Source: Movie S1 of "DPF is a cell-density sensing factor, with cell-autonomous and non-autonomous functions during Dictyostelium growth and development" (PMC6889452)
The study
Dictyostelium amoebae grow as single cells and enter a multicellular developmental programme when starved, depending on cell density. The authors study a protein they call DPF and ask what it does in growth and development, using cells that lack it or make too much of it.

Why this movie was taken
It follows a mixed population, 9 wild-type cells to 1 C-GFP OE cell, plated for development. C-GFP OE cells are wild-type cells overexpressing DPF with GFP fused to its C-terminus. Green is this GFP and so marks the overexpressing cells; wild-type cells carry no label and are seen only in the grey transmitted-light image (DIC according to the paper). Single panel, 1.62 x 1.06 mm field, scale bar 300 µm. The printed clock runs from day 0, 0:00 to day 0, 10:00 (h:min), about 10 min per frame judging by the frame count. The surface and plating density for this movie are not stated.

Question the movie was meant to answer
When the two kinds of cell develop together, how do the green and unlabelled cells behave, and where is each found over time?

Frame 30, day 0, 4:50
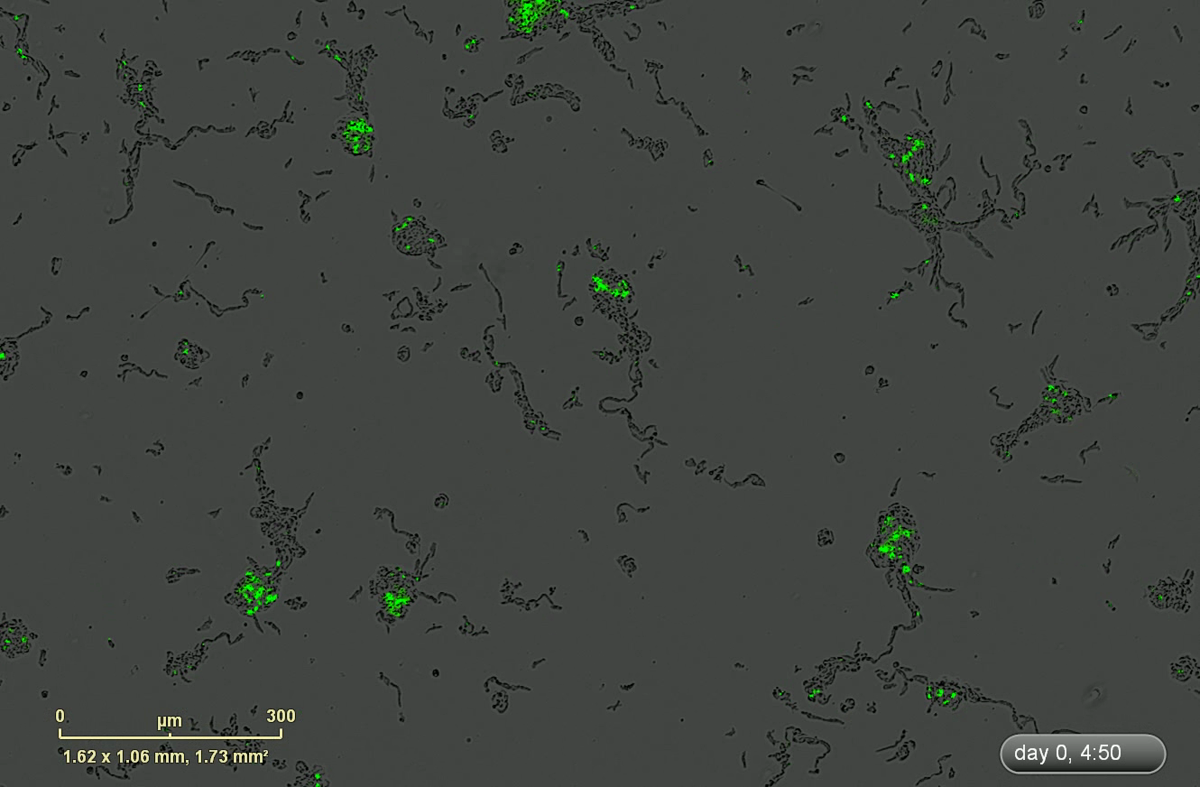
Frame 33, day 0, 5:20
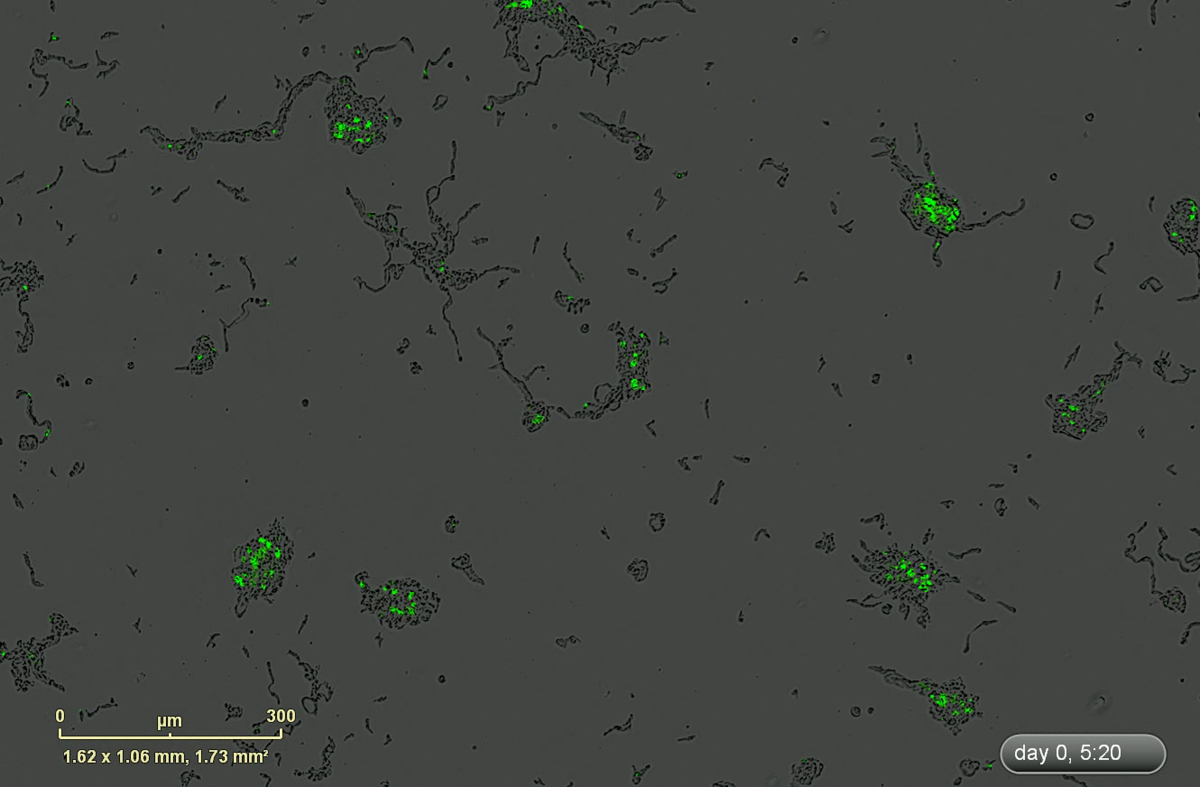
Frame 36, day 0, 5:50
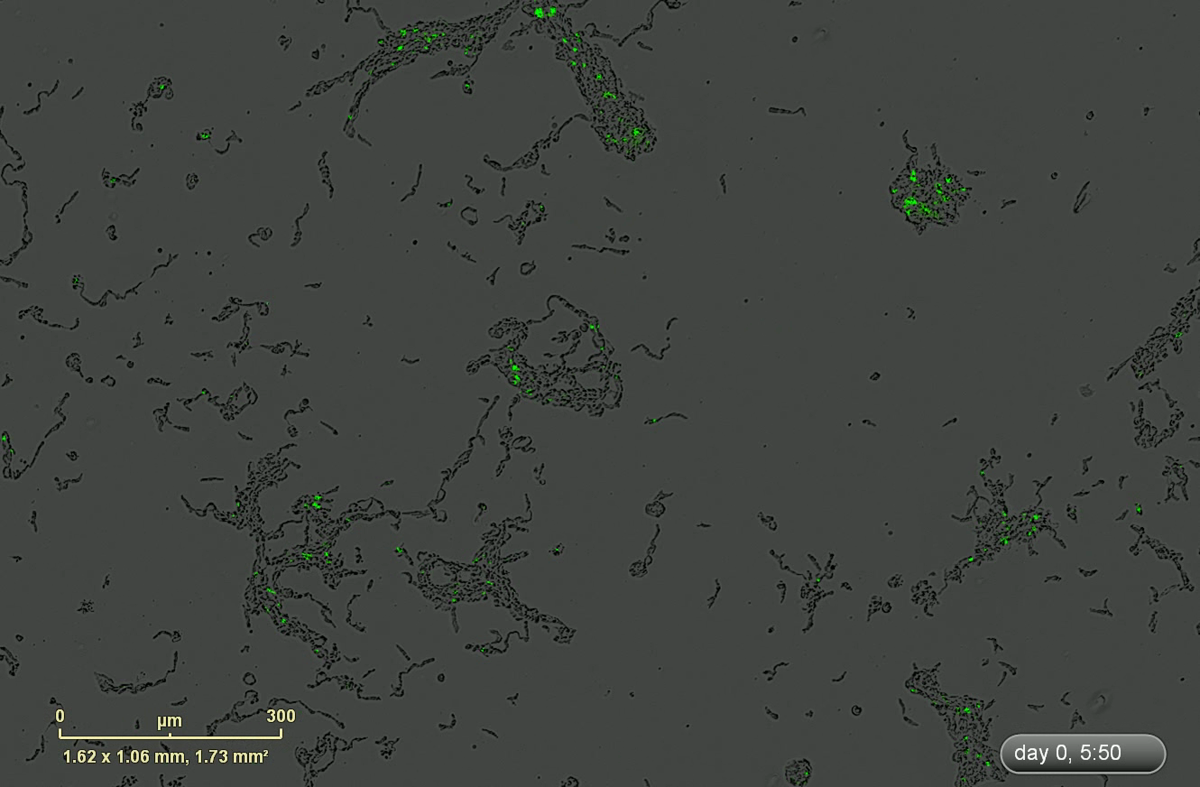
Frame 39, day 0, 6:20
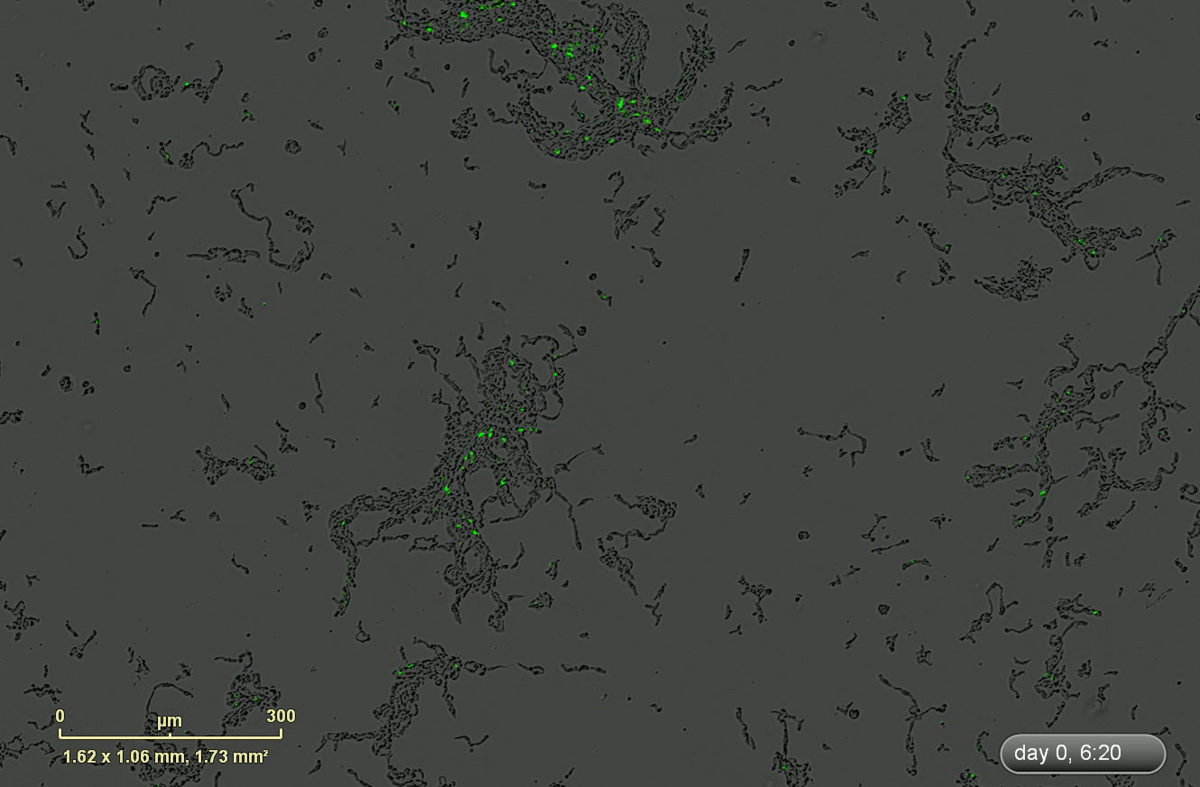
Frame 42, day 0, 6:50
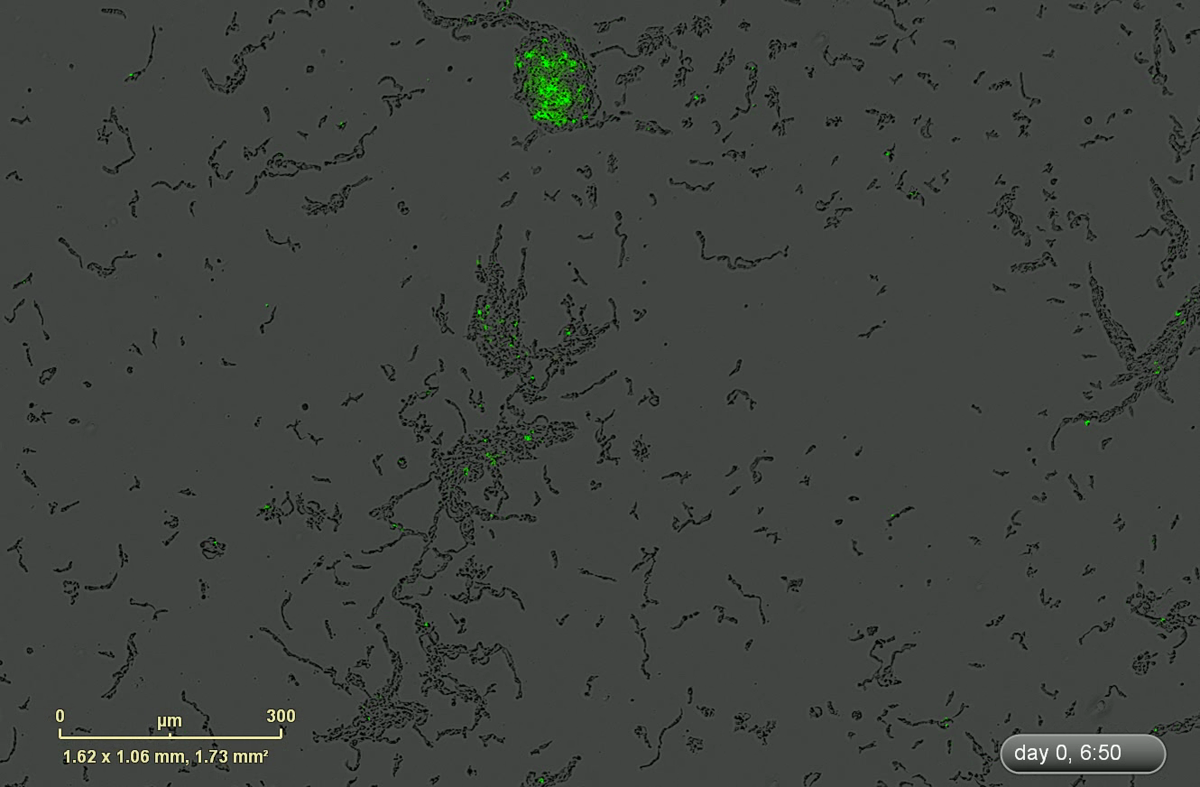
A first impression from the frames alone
Visible GFP in aggregates rises with compaction and falls with spreading, so core enrichment may be partly a thickness effect. Seen: the upper-right aggregate is strongly GFP-positive while round at 5:40, yet shows very few GFP cells when it becomes a star at 6:00. The top-edge head is bright when round at 6:00, sparse when open at 6:20-6:30 and bright again when compact at 6:50. Twenty minutes is short for so many cells to leave one aggregate unseen. Inference: rounding and piling may lift dim overexpressers above the display threshold, and flattening may hide them. True dispersal, or a change in GFP brightness itself, for example from the pH of its compartment, would look similar. This bears on how far the flat-core enrichment can be trusted.

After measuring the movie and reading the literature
Green label fades when cell clumps spread flat
In this one slime-mould movie the visible green label usually drops when a clump of cells spreads flat, without green cells being seen to leave, so how strongly green cells gather in clump centres cannot be read from brightness alone.

The tests that would settle the cause, raw integrated GFP, confocal stacks, a second label and a neutral-GFP mix, cannot be run on this single overlay movie. What follows separates what is seen from what is inferred.

Seen: visible green falls when aggregates open. The upper-right aggregate holds 112-115k units while round and drops 79%, to 24k, in 20 minutes as it spreads 3.4-fold. A large window around it shows the same loss and almost nothing at its border. Three more in-frame aggregates lose 57-69%, two of them with a clean exit check; a fifth was dropped because it reaches the frame edge. In a rule-based test, 15 of 16 expanding steps lost signal, 13 by more than 15%. The aggregates dim at different times, so field-wide exposure or focus is not the cause.

Also seen, and against a simple two-way effect: contraction raised summed green in only 9 of 21 steps. In the opening period, 5 of 8 stable-area masses also dimmed by more than 15%, though less than expanding ones (median x0.79 against x0.62). Outside the top region the signal never recovered. The dramatic brightening of the top head, from 91k to 650k, is real but includes incoming cells. The first reader's named examples are therefore right, but the 'rises with compaction' half does not generalise.

Inferred: stacking plus a display cut-off is the best account (about 60%). One fitted offset reproduces frame 37 but not frame 36, where 64k was seen and 94k predicted. Flattening before spreading, a general late decline, or a real change in GFP per cell could fill the gap. Cell exit is unlikely where it was checked. The pH version is weakened by the tag's peripheral position and expected cytosolic side.

The paper holds one unremarked control. In Fig. 8a, where all cells are C-GFP OE, heads are solid green and most loose cells look unlabelled. Uneven expression may contribute, but green centres are not in themselves proof of sorting from wild type. Equally, enrichment is not disproved: opened upper-right material is still about 7 times greener per pixel than loose cells, against about 110 when round, and separate green cells are visible in still-loose clusters at 4:00. Its true size cannot be measured here.

I found no discussion of this in the passages read. PMC4184345, opened at a check, uses two neutral labels, the type of control missing here. The principle is ordinary microscopy; what is left is a caution about one published inference, resting on one movie.

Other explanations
1. Real drop and regain of GFP brightness or surface amount per cell with packing: about 18%. For: frame 36 loses more than area predicts, and loss is larger than gain on contraction. The endosomal-pH version is weakened because the C-terminal tag should face the cytosol and is mostly peripheral (topology is inference); Fig. 6e also shows internal puncta.
2. General decline of GFP per cell (expression, bleaching) after about 5 h, coinciding with the opening period: about 14% as main cause. For: stable-area masses dim too in frames 32-41; loose-cell median peak fell 204 to 72. Against: upper-right lost 79% in 20 min straight after three steady frames, and expanding masses fall further (x0.62 against x0.79).
3. Green cells leave: about 5%. Against: empty border bands for 3 aggregates; not excluded for lower-right.
4. Whole-field exposure, focus or display rescaling: about 3%. Against: constant background 66/69/66 and asynchronous dimming.
5. Sorting of high expressers into centres: may coexist. Uneven expression (one dim cell of the few in Fig. 6e) could also contribute to Fig. 8a. It does not explain dimming in place.

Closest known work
Nearest in cells and experiment: PMC6889452 (source, opened in passages). Same movie; reads green centres as enrichment. What is left as new is only the dimming on opening and the caution it implies.
PMC3547869 (opened, passages): Dictyostelium cells form transient clusters periodically, in step with substrate distance, and TIRF intensity changes with that distance. Same: clustering with a geometry-dependent optical signal. Differs: small ensembles, minutes-scale, no overexpresser mixing.
PMC4184345 (opened, passages): GFP and RFP reporter cells mixed, with unimodal fluorescence checked by flow cytometry, to count non-aggregating cells. Same: mixed labelled cells at aggregation. Differs: two neutral labels, the kind of control missing here; no compaction effect in the passages read.
PMC6592521, PMC8901740 (listing only): irregular streams in tert mutants; second fluorophore to correct motion artefacts.
Dependence of widefield signal on thickness is established knowledge. Three searches aimed at it found no Dictyostelium mixing paper making the point.

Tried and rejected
Wide-box largest-component segmentation picked a neighbouring network in frames 34-35; replaced by hand boxes, then by a rule-based test. An earlier version of that test included merges; its merge-driven steps were removed. The hand-picked correlation (-0.82) overstated the link: the rule-based value is -0.42 (n=60). Bottom-right aggregate dropped (frame edge). Faint sub-cut-off signal was too small and codec-limited to recover hidden GFP. Top-head brightening rejected as proof of reversibility because of inflow. Single dilution factor does not fit both frames 36 and 37.

